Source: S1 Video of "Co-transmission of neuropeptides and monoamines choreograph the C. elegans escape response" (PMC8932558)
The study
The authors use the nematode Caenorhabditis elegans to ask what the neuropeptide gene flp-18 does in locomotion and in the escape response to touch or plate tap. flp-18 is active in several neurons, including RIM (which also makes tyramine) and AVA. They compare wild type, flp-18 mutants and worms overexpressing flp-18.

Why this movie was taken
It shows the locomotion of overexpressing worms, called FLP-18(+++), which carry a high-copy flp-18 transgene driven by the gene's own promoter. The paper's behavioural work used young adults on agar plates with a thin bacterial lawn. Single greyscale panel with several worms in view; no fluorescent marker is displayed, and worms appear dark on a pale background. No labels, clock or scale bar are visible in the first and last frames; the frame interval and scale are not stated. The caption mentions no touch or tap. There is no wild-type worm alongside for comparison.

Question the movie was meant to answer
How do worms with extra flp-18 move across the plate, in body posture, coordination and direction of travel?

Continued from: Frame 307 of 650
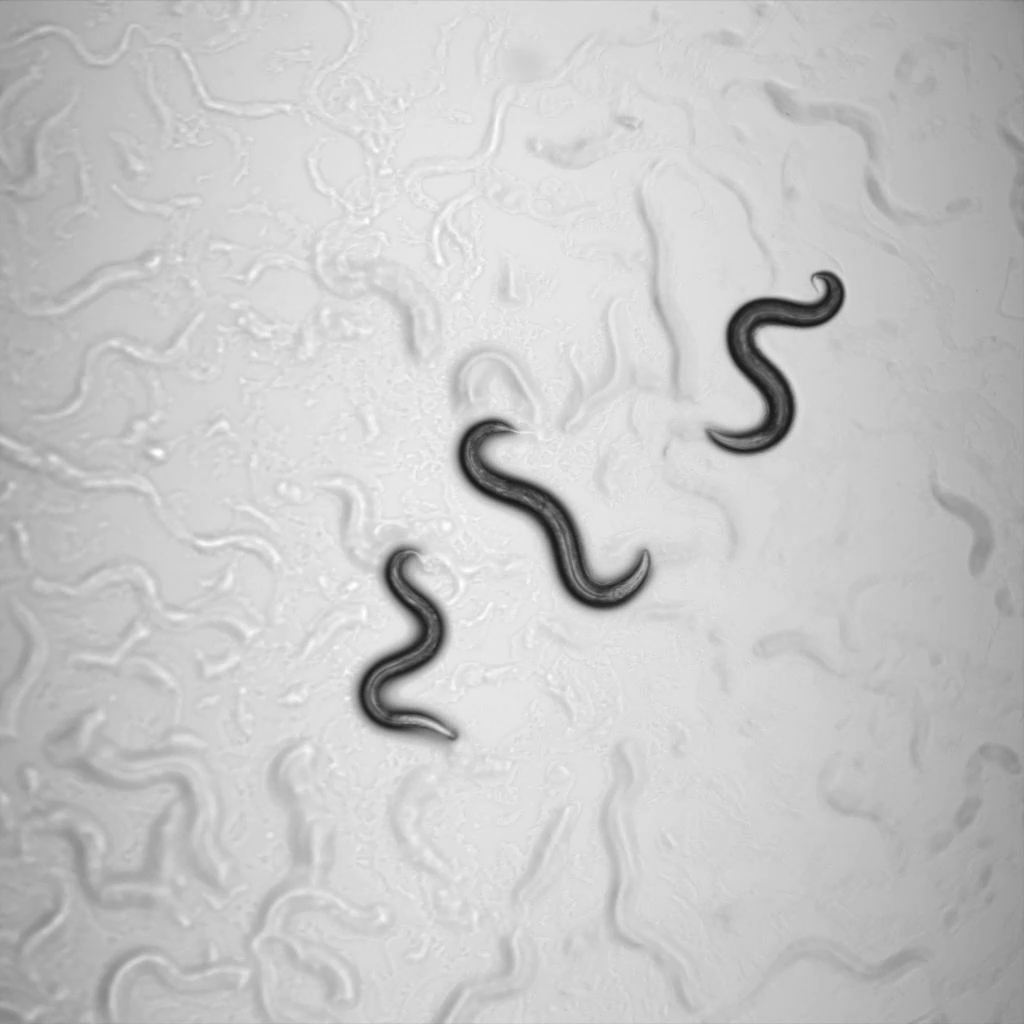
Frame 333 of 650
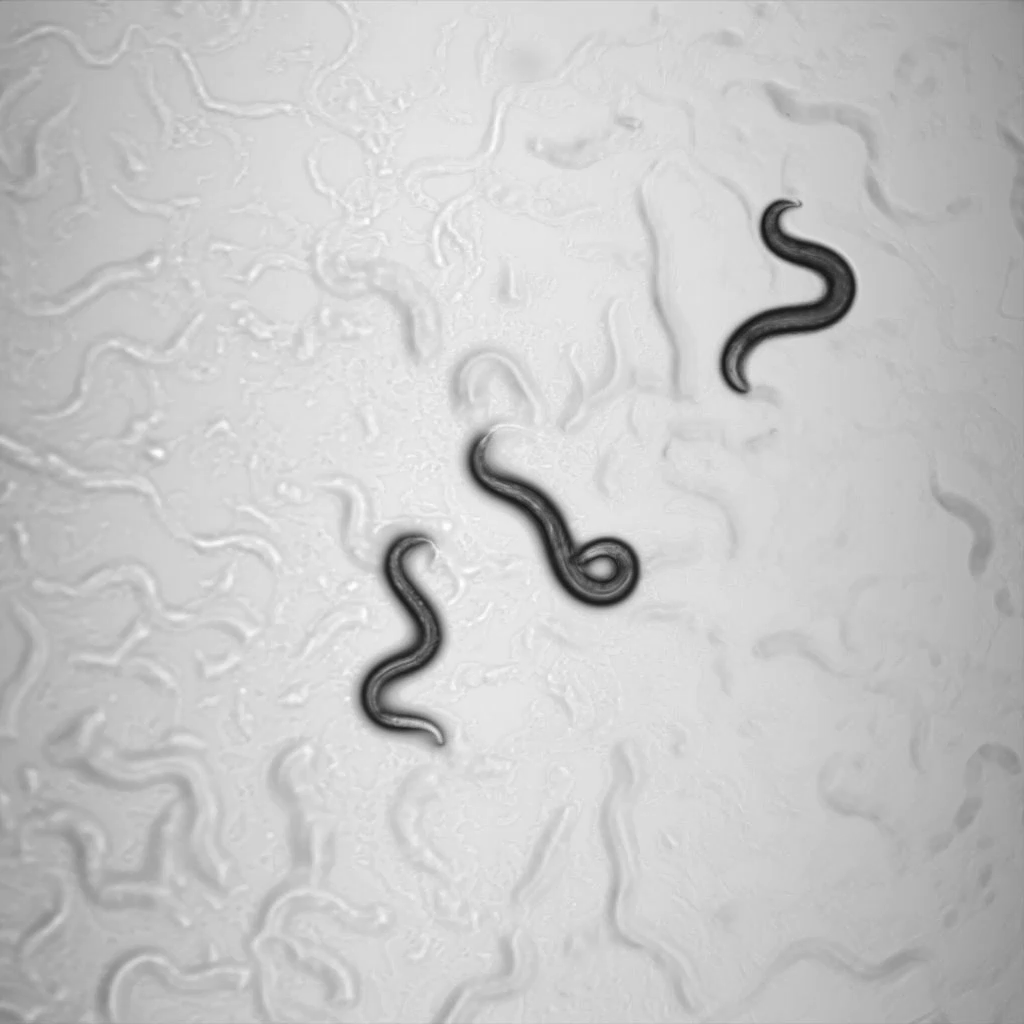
The first worm turns its short reversal into a steep turn, the classic reversal-then-omega sequence, unlike its earlier coil, which had no visible reversal before it. Its head bends to one side without the usual counter-sweep, tightening from a hook until it meets its own body and closes a loop. Its tail meanwhile draws out of the old groove, slowly and then faster, so forward drive through B-type motor neurons has resumed. In escape responses, RIM tyramine acts through SER-2 on GABAergic neurons to lessen their inhibition of ventral muscle (PMC3614513); similar sustained one-sided contraction is plausible here, but the ventral side cannot be identified. Excess FLP-18 could deepen the bend.

The neighbour's reversal continues, fast at first, its tail swinging from one side to the other as its head follows. It then slows to about half that pace without stopping, its head straightening, bending to one side and hooking at the nose while the headward wave continues. The third worm backs only slightly. The shared reversal has thus split into separate programs, arguing against any lasting common drive.

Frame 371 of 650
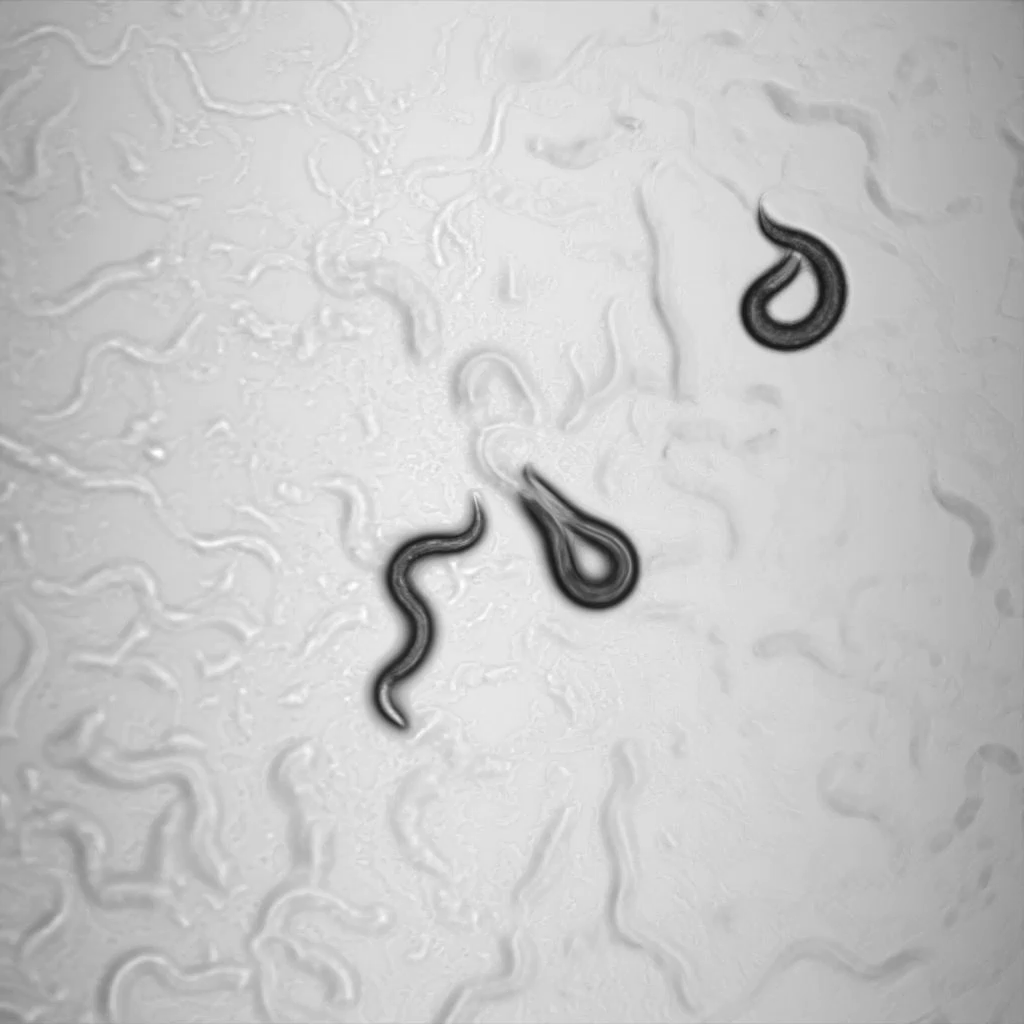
The neighbour ends its long reversal with a steep turn, making it the second worm to run reversal into an omega-like bend. It backs a little further while its head sweeps and straightens, then the head curls to one side, tightens into a hook and closes against its own body as the tail uncurls and is drawn forward. Drive has therefore passed from A-type to B-type neurons while one side's muscle stays contracted, consistent with reduced GABAergic inhibition on that side. Tyramine could contribute, and excess FLP-18 may deepen the bend, but ordinary escape turns also do this.

The first worm carries its turn through. Its head slides along its own flank and past its tail, while the tail leaves its groove and the loop's apex stays fixed on the agar, leaving it in a hairpin that nearly reverses its heading.

The third worm backs in a short burst, its tail thrusting outward as its head is drawn in, then slows as the tail curls. Reversal, turn and re-advance thus remain correctly sequenced.

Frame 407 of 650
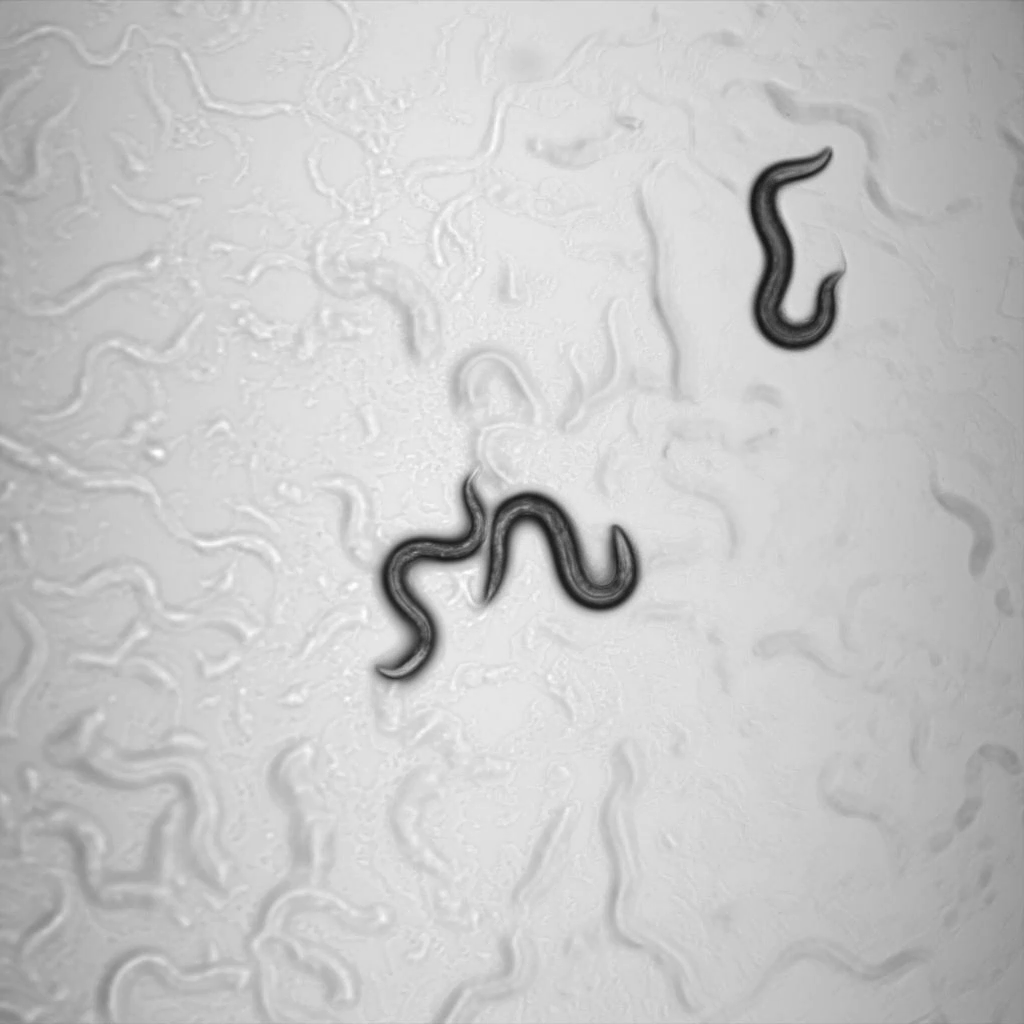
The first worm abandons forward crawling before leaving its hairpin and starts another reversal, so its turn is not followed by a sustained run, qualifying my earlier statement that re-advance was correctly sequenced. Its paler head briefly extends past the tail. The pointed tail then hooks outward and leads, while the head sweeps and withdraws along its own flank. The old loop stays nearly fixed on the agar and ends nearer the head, a headward wave consistent with renewed A-type drive under AVA.

The neighbour instead completes its exit by B-type-driven forward movement: its head slides past its tail, straightens, hooks and swings to the opposite side, while the tail follows around the loop. Head bending has therefore escaped its one-sided bias.

The third worm keeps backing slowly, its head drawn in and bent sideways. Excess FLP-18 could be lowering the threshold for reversal or prolonging a reversal-prone state, but self-contact during the turn could also have triggered the first worm's switch.

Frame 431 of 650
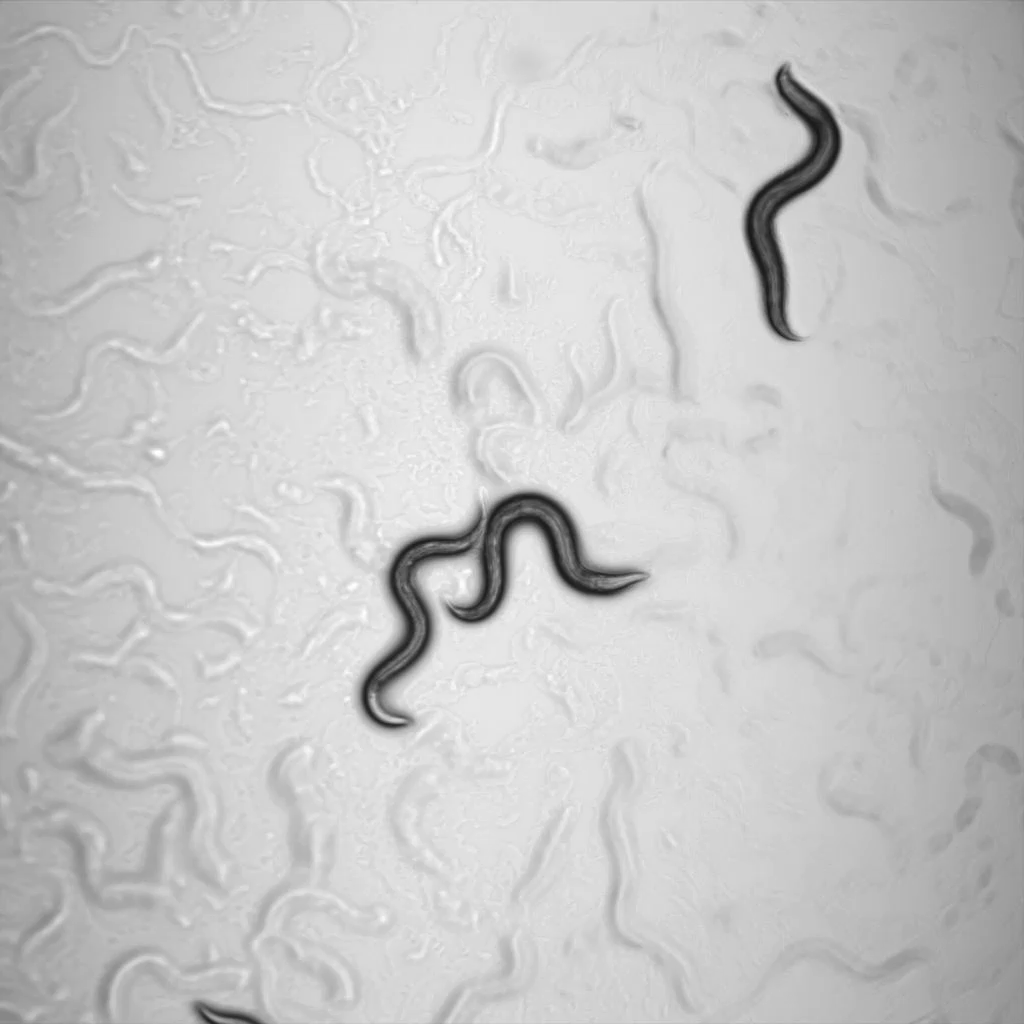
The animals' directions diverge again, each following its own switch. The neighbour turns its omega-like turn into a real forward run of about a quarter of a body length. Its head sweeps to one side and then the other, a new bend forms behind it, and its tail unwinds around the loop. The body opens into a shallower S, so excess FLP-18 does not impose deep curvature constantly, and B-type drive can produce efficient travel.

The third worm stops backing and creeps forward: its head straightens and hooks to the opposite side while its tail slips out of its groove. The first worm lies against that tail; in other work, posterior touch promotes forward crawling through PVC, but a spontaneous switch is equally possible.

The first worm's reversal almost pauses and then moves faster. Its tail curls outward as its head uncurls and is drawn in, with the middle loop fixed on the agar, consistent with continued AVA and A-type drive. A fourth worm begins entering the field, too little visible to judge its direction.

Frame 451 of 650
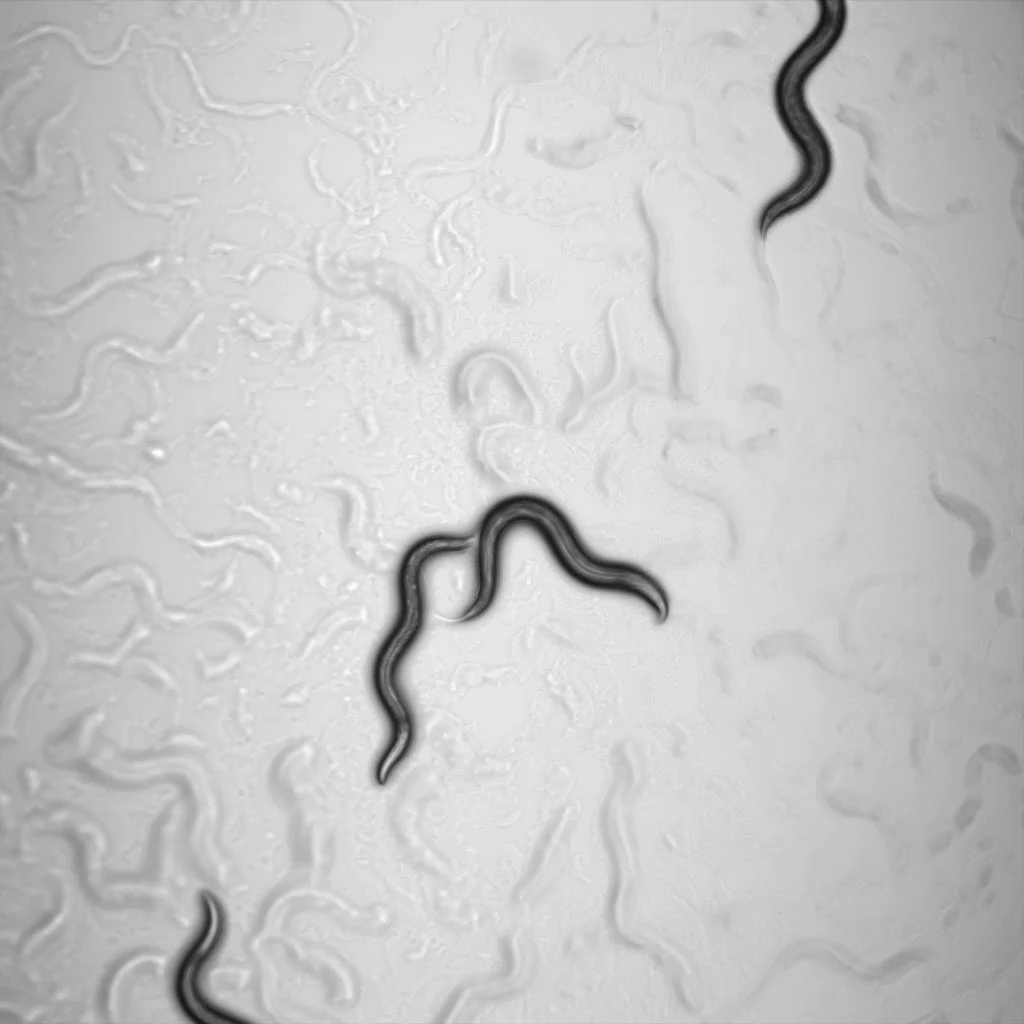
The worms now mostly share forward crawling, with B-type drive sending bends tailward in order. The neighbour sustains its run until its head leaves the field: its tail follows the groove of its own body and the bends stay moderate, so excess FLP-18 allows an efficient run after an omega-like turn. The third worm's restart also persists: its head sweeps, straightens and extends into fresh agar while its tail slips along the first worm's flank, giving it its clearest forward progress so far.

The first worm ends its second reversal during this interval. Until about frame 439 its pointed tail still pushes outward into a hook; the tail then draws back out, leaving an empty groove, while its paler head hooks, straightens and extends. A-type drive has thus given way to B-type. The old omega loop, already backed through as far as the head end, opens out. The arch that remains along its body is the bend its tail made as the reversal began.

The fourth worm enters with a sweeping, probably head, end leading. Strong bending therefore appears episodic, concentrated around reversals and turns.

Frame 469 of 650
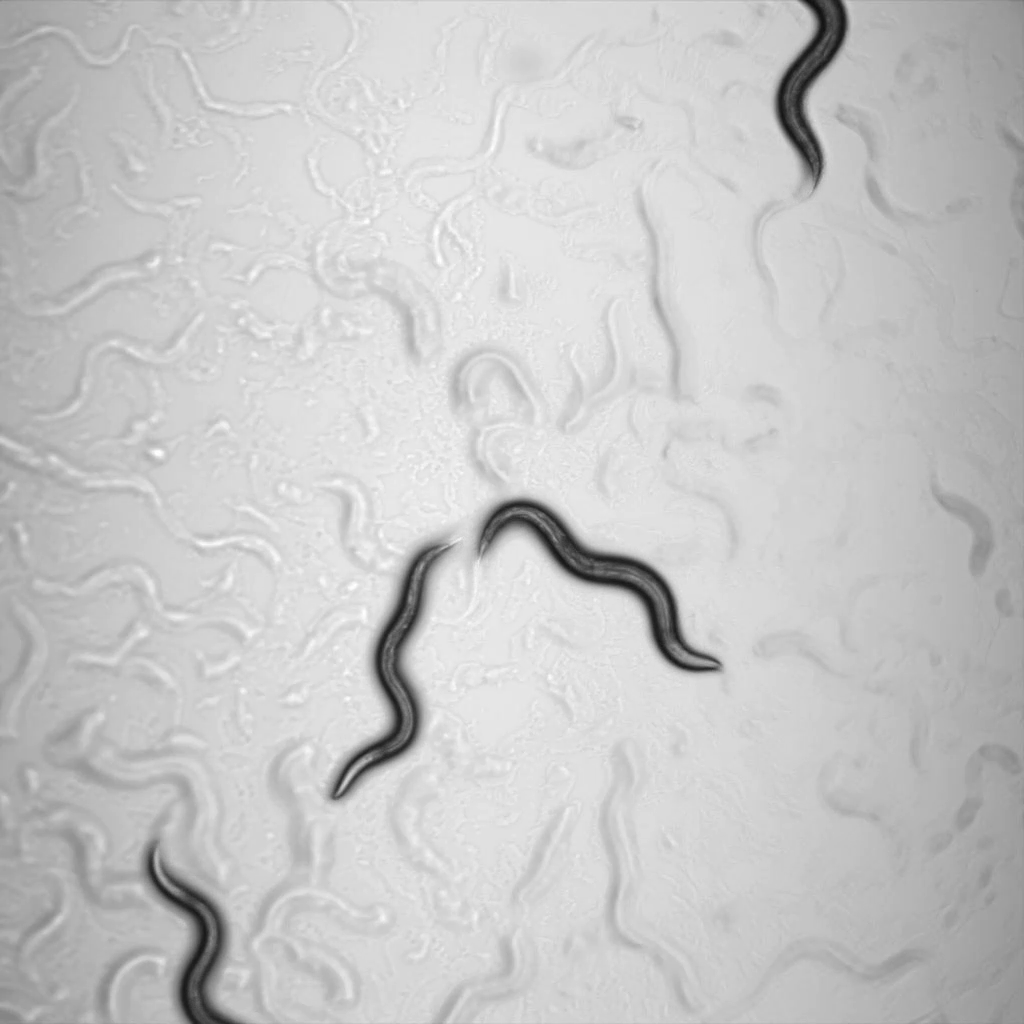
All four worms now share one program, forward crawling, so B-type drive is dominant even with excess FLP-18. The first worm gives the clearest evidence: its head hooks to one side, extends, then bends to the opposite side, while its tapered tail is drawn along its narrow groove. The deep arch that its tail formed during the preceding reversal stays nearly fixed on the agar and now lies close to the tail, so the bend has passed tailward along the body, while the newer bends at the front are shallower. The body thus leaves, head first, through a bend that backing had made, by ordinary wave propagation.

The third worm hooks and extends its head too, but its tail slips only a little, so it remains slow. Its forward crawling continues after its tail separates from the first worm, so ongoing contact is not required, although touch could have started it.

The neighbour's tail rounds the next bend of its groove, and the fourth worm enters head first, sweeping. No reversals occur, consistent with episodic rather than constant strong bending.

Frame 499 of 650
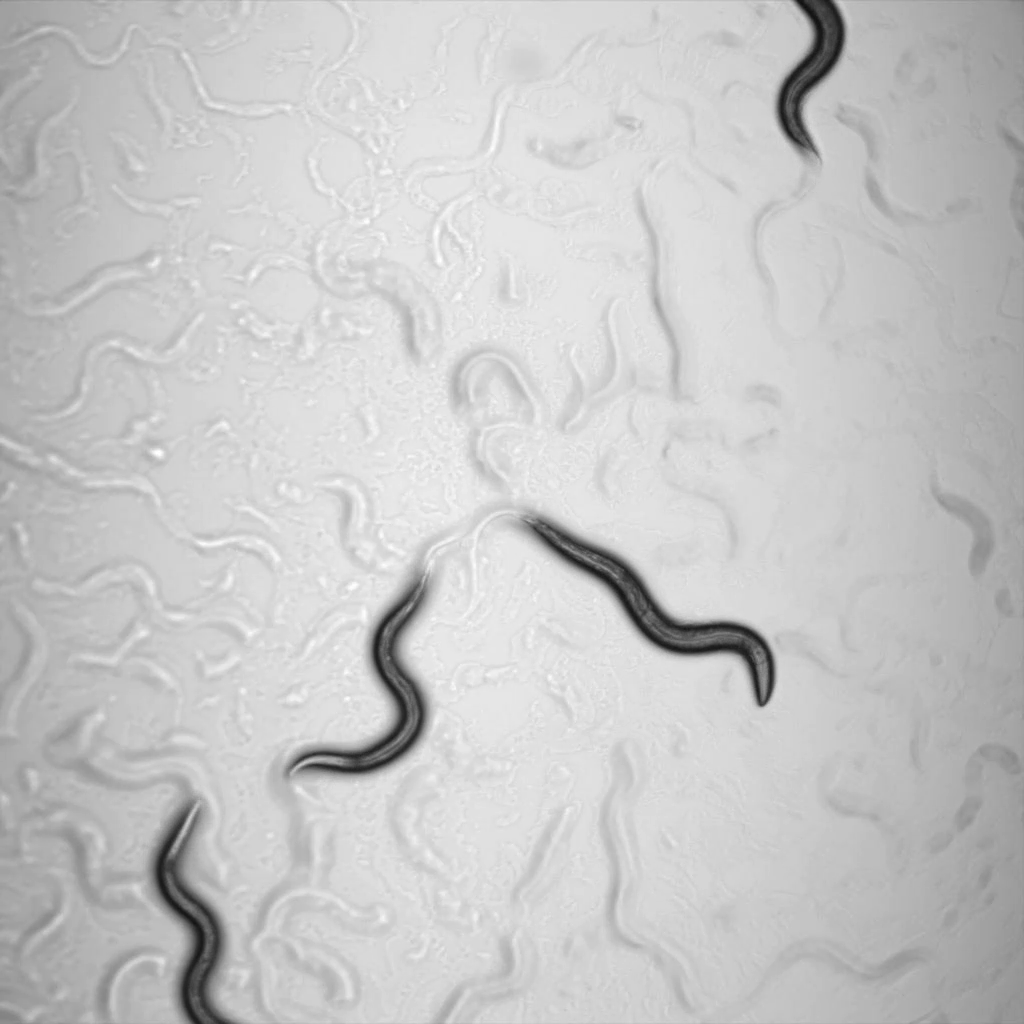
The four worms keep to B-type-driven forward crawling without a reversal, so the reversal-prone phase has not returned despite continuous excess FLP-18. The first worm finally clears the deep arch left from its reversal: its tail is drawn around the last of it, leaving an empty groove, and its rear body is nearly straight. Its head bends to one side, then to the other, and the bend set up by that first swing ends further back along the body while staying almost in place on the agar. It advances in pulses, slowing while its head hooks and moving again as the head extends. The new neck bend is nearly a right angle, either a steep steering bend or the start of another turn.

The third worm now progresses more clearly, its head sweeping and hooking outward as its tail leaves its groove, so its earlier sluggishness was probably a behavioural state rather than a fixed propulsion defect. The neighbour and fourth worm advance only slowly, the latter still alternating head bends.

